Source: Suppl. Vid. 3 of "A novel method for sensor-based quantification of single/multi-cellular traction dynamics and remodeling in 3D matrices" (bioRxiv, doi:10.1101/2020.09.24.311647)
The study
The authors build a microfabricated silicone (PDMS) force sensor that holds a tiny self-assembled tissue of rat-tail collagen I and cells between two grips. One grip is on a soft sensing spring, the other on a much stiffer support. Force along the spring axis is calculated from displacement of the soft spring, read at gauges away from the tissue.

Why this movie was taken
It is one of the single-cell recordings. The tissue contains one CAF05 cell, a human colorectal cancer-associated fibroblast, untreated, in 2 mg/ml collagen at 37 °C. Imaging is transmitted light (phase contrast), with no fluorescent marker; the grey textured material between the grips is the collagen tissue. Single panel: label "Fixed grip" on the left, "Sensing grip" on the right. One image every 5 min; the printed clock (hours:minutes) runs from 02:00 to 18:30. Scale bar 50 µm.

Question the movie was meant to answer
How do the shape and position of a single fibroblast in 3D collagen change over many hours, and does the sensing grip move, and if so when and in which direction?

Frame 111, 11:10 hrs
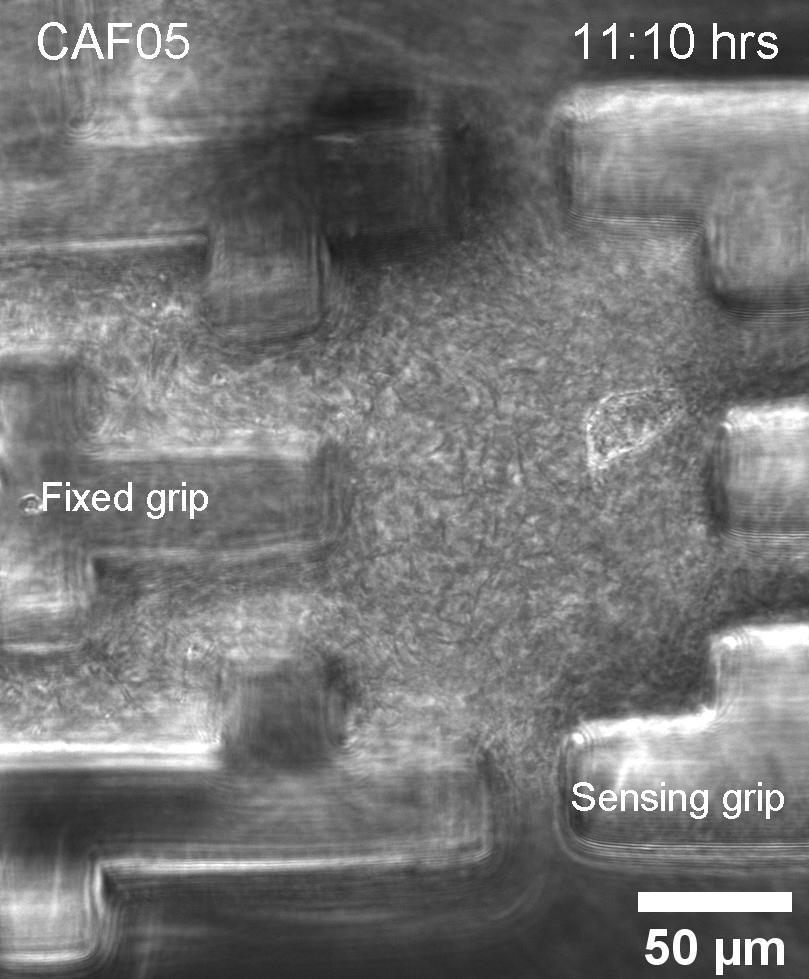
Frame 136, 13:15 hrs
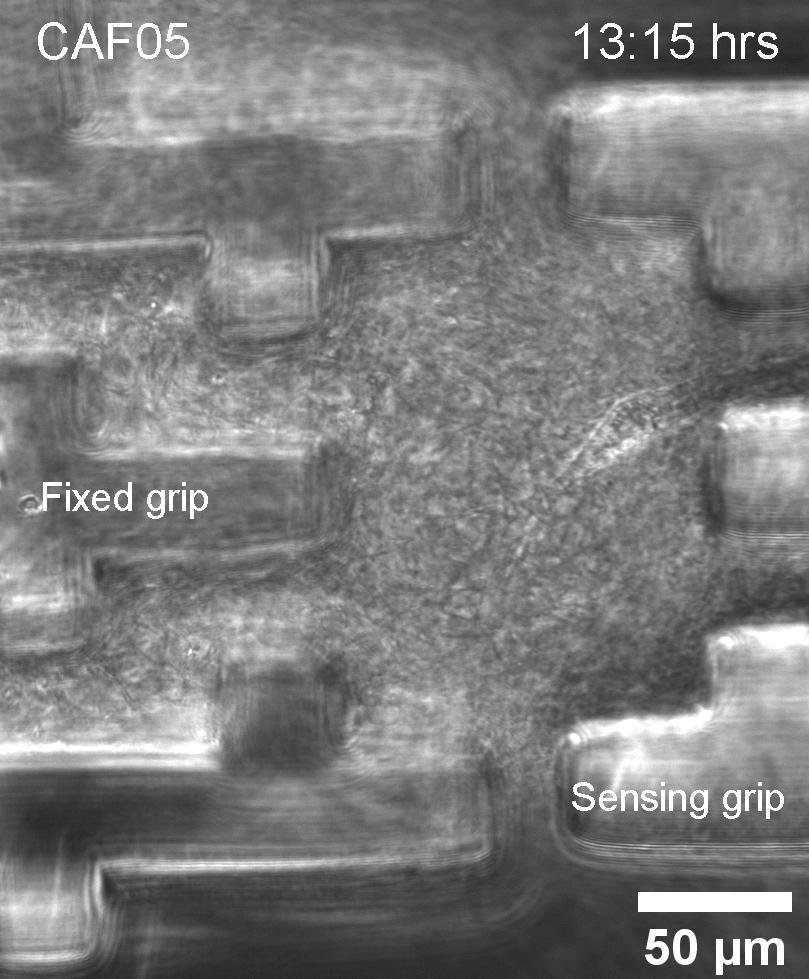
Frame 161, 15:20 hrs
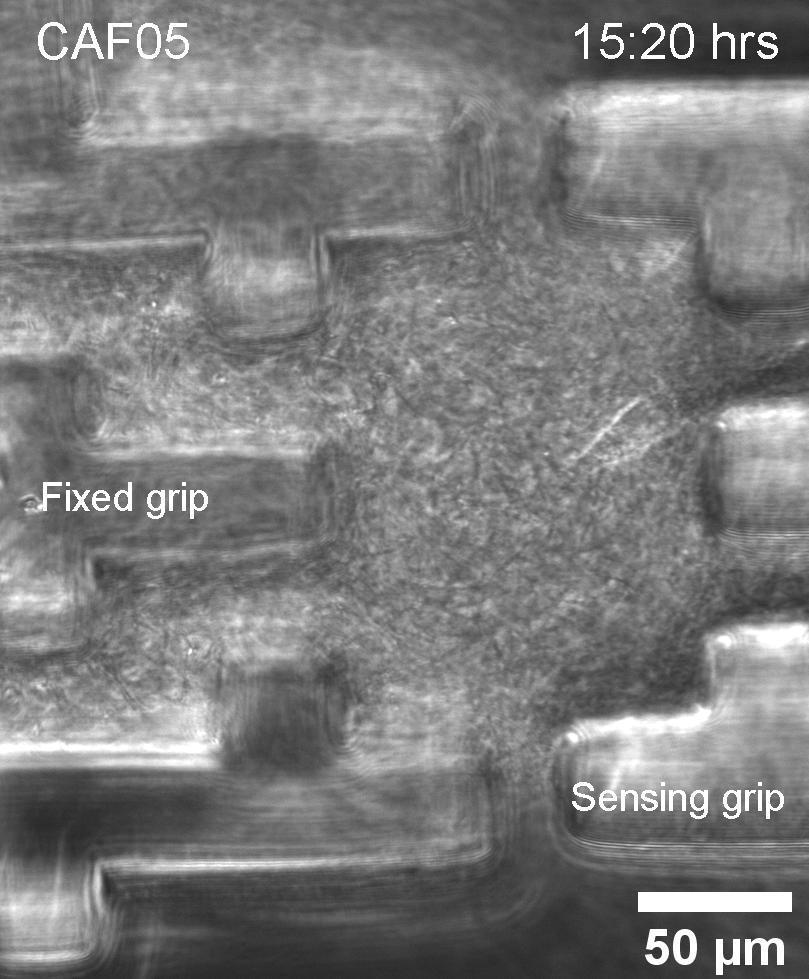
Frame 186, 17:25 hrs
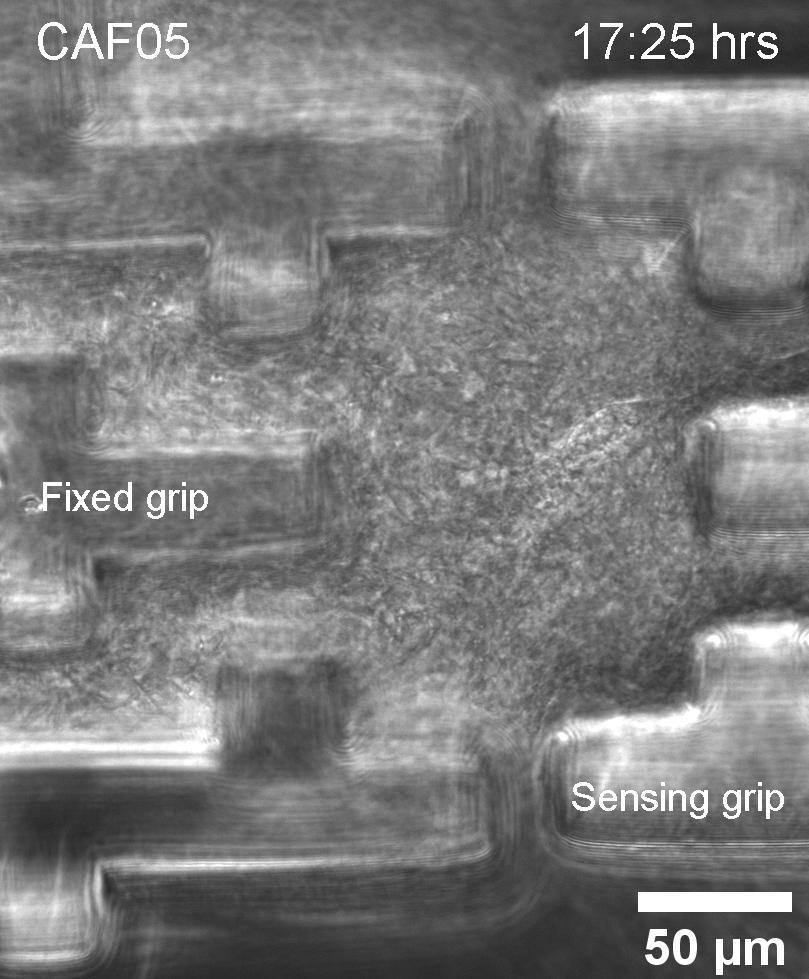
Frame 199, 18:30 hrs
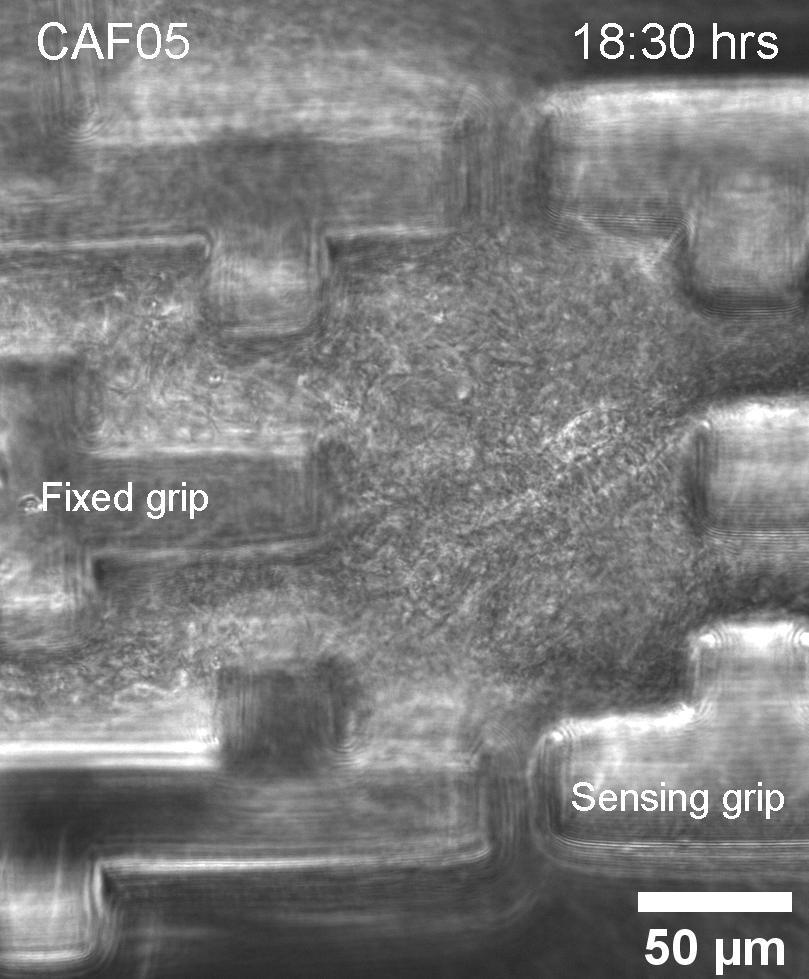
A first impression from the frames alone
The grip springs back as the cell's taut edge breaks up, then reloads within about 15 min. Seen: the sensing grip advances about 3.6 µm between 16:00 and 16:40. It rebounds by about 1 µm as the cell's straight edge kinks (16:50) and breaks up (16:55), then regains most of that by 17:10. The fixed grip stays put and collagen converges on the cell during the advance. Established: integrin adhesions and stress fibres can slip or break under load and re-form. Inference: one anchorage or one edge bundle carried roughly a quarter of the recent load, and the remaining anchors held the rest. Seeing a single load-bearing edge fail inside a 3D gel while the whole-tissue reading drops would be unusual. It happened once, at 5 min sampling, so the order of kink and rebound is barely resolved.

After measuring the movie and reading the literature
A fibroblast briefly loosens its pull on collagen
In one event in one cell, a fibroblast pulling hard on collagen lost about an eighth of its force within 15 minutes around the time one straight edge bent and faded, but other edge losses came without a force drop, so the edge cannot be called the cause.

The tests that this finding needs went against it or cannot be run. Finer timing cannot be run at 5 min per frame; actin and adhesions were not labelled; and edge loss does not predict force loss elsewhere in the movie. What follows concerns one event in one cell.

A lone cancer-associated fibroblast in a strip of collagen pulls a soft grip inward. From 16:00 it pulls harder, then the grip slips back. The rebound is real. The sensing grip advanced 3.50 µm by 16:40, gave back 0.90 µm over three frames to 16:55 and stood at 3.34 µm at 17:10. The prongs agree, and the two reliable fixed blocks moved under 0.2 µm. The authors' gauge shows the dip, about 42 to 37 nN, well outside their ±1 nN cell-free noise. The loss is about an eighth of total force and a fifth of the recent rise. The gauge regained only about 1 nN by 17:10 and needed until about 17:30, so a 15 min reload is doubtful.

The edge change is also real: the lower edge was straight at 16:40-16:45, kinked at 16:50-16:55 and then faded, with an edge higher up by 17:05.

Cause is not supported. Grip loss began while the edge was straight, and nearly half had happened by the first kinked frame, although that first step is within noise. Collagen at the cell's far end moved with the grip rather than recoiling from the cell. Of the 8 largest falls in edge contrast over hours 12-18.5, 1, this one, came with a grip drop of at least 0.45 µm; 3 came with net advances of at least 0.43 µm. Of 6 such grip drops, 1 had an unusually large edge fall. The overall correlation was 0.03 (p = 0.47). The contrast measure is coarse, so a link in this event remains possible.

The best reading is a short relaxation that included both force loss and edge retraction (about 45%), with chance overlap close behind (32%), failure of the visible edge or anchor at 13%, and an unseen slip at 7%.

The paper plots the dip and describes periodic force gain and relaxation, but does not discuss this event or its edge. The nearest opened paper, PMC6414652, reports adhesion failure and matrix recoil in fibrous gels. In the single-3T3 movie, 0 of 1 inspected grip declines showed edge failure. This is an ordinary single event; labelled actin and paxillin at 30 s or less with the gauge running would decide it.

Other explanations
(a) Chance overlap of an ordinary traction fluctuation with continual edge remodelling (about 32%). For: 7 of the 8 largest edge falls had no grip drop of 0.45 µm; correlation 0.03, p = 0.47. Against: the metric mixes both edges and focus, and this is the largest grip drop together with the largest 3-step edge fall (0.0056 from 16:50), overlapping in time. (b) The visible edge or its far-end anchorage failed and caused the drop (about 13%). For: the coincidence. Against: drop begins with the edge straight; collagen at the lower-left end moved with the grip (+0.32, +0.01, +0.44 µm per step), not away from the cell, and collagen nearer the fixed grip mostly did too (+0.30, -0.12, +0.20 µm); the upper edge split at 14:20-14:30 with D -0.76, -0.37, -0.56 µm, no net loss. (c) Slip of an out-of-focus process elsewhere (about 7%): not testable in one focal plane. (d) Stage, focus or rotation artefact (about 3%): fixed blocks nearly still and the gauge shows the dip; part of the image-based recovery may still be exaggerated, since it outruns the gauge.

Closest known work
PMC6414652 (opened, keyword passages) is nearest: fibroblasts stretch fibrous matrix, trailing adhesions fail, matrix recoils and the cell shoots forward, also in 1 mg/ml collagen. Same: build-up then loss with matrix motion. Differs: there the recoil is local and the cell translates; here no local recoil was found, and a tissue-level force gauge exists. PMC2764386 (opened, keyword passages): simultaneous imaging and force in collagen, linking protrusion and retraction to force in a population of about a million cells. PMC3749209 (abstract only): local stress-fibre strain events with paxillin and zyxin; no gel-wide force. Left as new: only the dated pairing of one edge change with one published single-cell force dip, n = 1.

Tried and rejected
Far edge of the lower sensing prong discarded: the printed label pins its track. Upper fixed prong rejected as reference: spread about 0.3 µm between variants. The quoted 4.6 nN/µm gives 4.1 nN for the drop; matching the 3.5 µm and 25 nN rise gives about 7 nN/µm, so the quoted constant may be another device's and the plotted force is used. Upward collagen drift left of the cell looked event-specific but occurs at every step 175-185. Apparent drops at 12:50-13:10 (0.77 µm) coincide with grainy, possibly refocused frames, while the gauge inset falls only about 1.5-2 nN; they are listed as drops but are less trustworthy. Edge contrast does not separate the upper from the lower edge, so a check is a coarse specificity test.

